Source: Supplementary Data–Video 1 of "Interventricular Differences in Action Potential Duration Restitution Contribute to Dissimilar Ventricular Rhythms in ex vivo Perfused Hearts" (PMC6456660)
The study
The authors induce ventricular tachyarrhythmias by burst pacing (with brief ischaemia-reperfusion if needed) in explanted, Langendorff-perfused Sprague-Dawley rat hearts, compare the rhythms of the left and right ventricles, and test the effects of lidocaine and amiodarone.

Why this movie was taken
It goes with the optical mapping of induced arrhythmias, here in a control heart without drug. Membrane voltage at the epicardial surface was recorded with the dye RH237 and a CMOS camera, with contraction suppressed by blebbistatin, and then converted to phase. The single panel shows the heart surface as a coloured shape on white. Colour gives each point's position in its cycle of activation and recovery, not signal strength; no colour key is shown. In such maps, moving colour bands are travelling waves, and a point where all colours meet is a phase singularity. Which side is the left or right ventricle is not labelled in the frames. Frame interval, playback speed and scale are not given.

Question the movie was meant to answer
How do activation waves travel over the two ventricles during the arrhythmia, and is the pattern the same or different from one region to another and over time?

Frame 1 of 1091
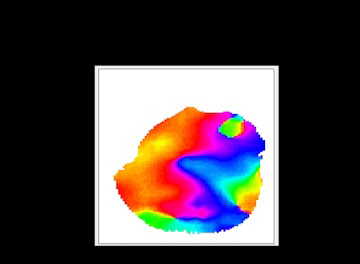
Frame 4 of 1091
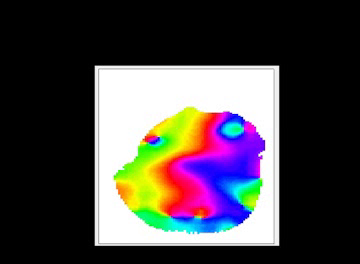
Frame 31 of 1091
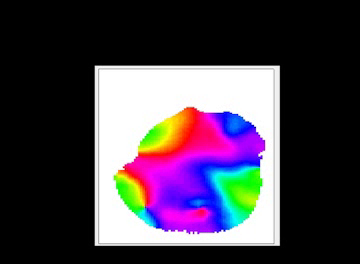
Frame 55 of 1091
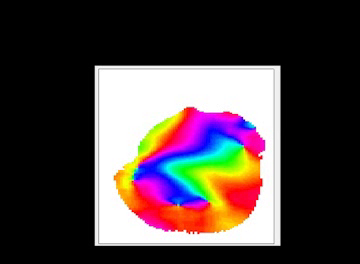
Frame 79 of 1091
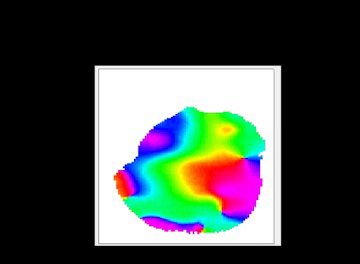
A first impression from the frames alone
A fixed seam may join the two indentations, bending the wave and fixing several wavebreak sites. Seen: the cusp of the bent wave lies on roughly the same cross-heart line in cycle after cycle (frames 1, 63, 94, 125, 312, 374, 623, 778, 809). Convergence points recur at or near its flank end (55, 63, 156, 374, 498, 505, 685, 934) and just inside the far-margin indentation (63, 79, 94, 343, 498, 523, 654, 809, 934, 1058). Above the line the far half is often nearly uniform in phase (778, 1027), while below it phase changes steeply toward the lower far margin. The notes treat the far-margin site, diagonal and flank tip separately. Inference: one structure could link them, such as a groove, large surface vessel, fibre-angle change or ventricular junction, or a collision line between fronts from the upper flank and outer tip. A collision line alone would explain the cusp but not so readily the recurrent far-margin ends. Mask indentations can also mark weak signal.

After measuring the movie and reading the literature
Rat heart wave slows at one fixed band
In one recording of one isolated rat heart, the travelling wave was delayed by about a third of a cycle at the same band on the right-ventricular side in all 34 cycles measured, but its cause is untested and the band does not clearly reach the far edge, where recurring phase singularities seem to be a separate, local matter.

What cannot be tested comes first. This is one heart, one movie and one nearly repeating rhythm, with no pacing, raw fluorescence or histology. The cause of any fixed feature is therefore untested, and because the wave keeps taking a similar route, a structural and a functional slow zone would look alike.

What is seen is a real delay. About 90% of the heart pixels share one frequency. In all 34 cycles the phase changes most steeply at the same place on the flank half of the heart, wandering only from row 53 to 58.5. Crossing it costs a median of 0.33 of a cycle, more than equal steps above or below in 34 of 34 cycles. Activation times give a similar 0.25-0.31. Signal on the middle of the band is strong, though weak at its flank edge. The two sides complete about the same number of cycles, with exceptions: 34 against 37 activations in one column and 32.9 against 36.0 near the far margin. Delay fits better than lasting block, but occasional failures or detection errors are not excluded.

The first reader's single seam is not supported. The cusp is a different line, 13-18 pixels lower. On the far half the steep row is at or near chance, 8 to 18 of 34 cycles, although the delay tapers gradually. Few wavebreaks lie along the band, and breaks at its two ends do not coincide beyond chance.

The far-margin breaks are a matter of their own. They occur in 22 of 34 cycles and 137 of 141 have one sign, unlike a bad spot that gives equal signs. Yet signal there is poor and only 3 of 17 episodes last a cycle. Matching outlines by hand places them at the end of a dark slit in the camera picture; what the slit is remains unknown.

Two colliding fronts could make the cusp. It did not move as a free collision line should, but the natural variation was too small for a strong test. For the band, fibre direction, fast rate, overlapping tissue or an outflow-tract junction, slower than RV free wall in some mouse pacing tests, all remain.

The paper plots the bent bands without describing them, and its block line is interventricular and from other recordings. Persistent lines with brief singularities are known in rabbit VT. What is left is a modest example of a known kind.

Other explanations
1. Collision of two fronts makes the cusp. For: phase is latest there and the vertical gradient changes sign. Against: predicted shift with change of lead is 5.1-6.5 px/rad by injection at x=80, 6.6-7.4 analytically; observed 1.9±3.6, 0.2±3.0, 2.9±3.2 at x=70, 80, 90 (33 cycles, 95% intervals). Lead varies by only 0.2 rad, about 1 px of shift, so the test is weak, and one cycle (27) was left out of it. 0.35 as main cause of the cusp; it does not by itself explain the steep band.
2. One structural seam joining both indentations (first reader). For: opposite signs at the two ends; contours in frames 63, 655, 809 do run towards the far site; delay tapers gradually instead of stopping. Against: far half at or near chance, few breaks along it (9, 6, 0 detections at x=70, 90, 110), ends not linked in time. 0.12.
3. Noise or weak signal. The upper ring, a known bad spot, gives 64 and 65 detections of each sign; the far site gives 137 and 4, so it is not pure noise. But local power there is 0.18, against 0.88 just below, so a border of good and poor signal may well contribute. 0.2 for the far site; 0.05 for the band at x=60-90; not excluded at its flank edge.
4. Overlapping tissue (atrial appendage or outflow tract). Dim wedge fits; one shared frequency makes independent atrial activity unlikely. 0.2.
5. Functional slowing by fibre direction or fast rate. Untestable without pacing. 0.45.

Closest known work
PMC6456660 (opened, source): interventricular line of 2:1 block during VT. Same preparation; differs in place and in being block, not a roughly 1:1 delay.
PMC8494009 (opened, passages; nearest on mechanism): in VT of rabbit hearts (n=6) nearly all singularities lie on phase-defect/block lines that outlast them. Same: a persistent line and brief singularities. Differs: here few singularities lie along the band.
PMC13705599 (opened, passages): block lines and anatomical boundaries produce false singularities.
PMC7983010 (opened, passages): same lab, rat LV, stable rotational activity set by fibrosis and coupling; RV not mapped.
PMC4296345 (opened, passages): lower effective conduction velocity (with some pacing sites) and more fibrosis in mouse outflow tract than RV free wall; a candidate cause.
PMC12259691 (abstract only): sheep outflow-tract epicardium activates late.
Left as new: only the description of a fixed basal-RV delay band in this one recording.

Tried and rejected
- One sharp line from notch to notch: not supported; far half 8-18 of 34 cycles against about 13 by chance.
- Cusp and steep band as one line: rejected.
- Ends linked in time: not found.
- Band as low-signal line: rejected at x=60-90, open at the flank edge.
- Freely moving collision line: disfavoured by a weak test.
- Far site as pure noise: rejected by sign purity, though signal there is poor.
- My earlier remark that cycle 27 is the one clear outlier: withdrawn; the least typical cycles by similarity are 31, 15, 2 and 4.
- Speed in cm/s: not given, as scale and frame interval are not stated.
- Figure registration was by hand from a compressed image; no pixel overlay was possible.

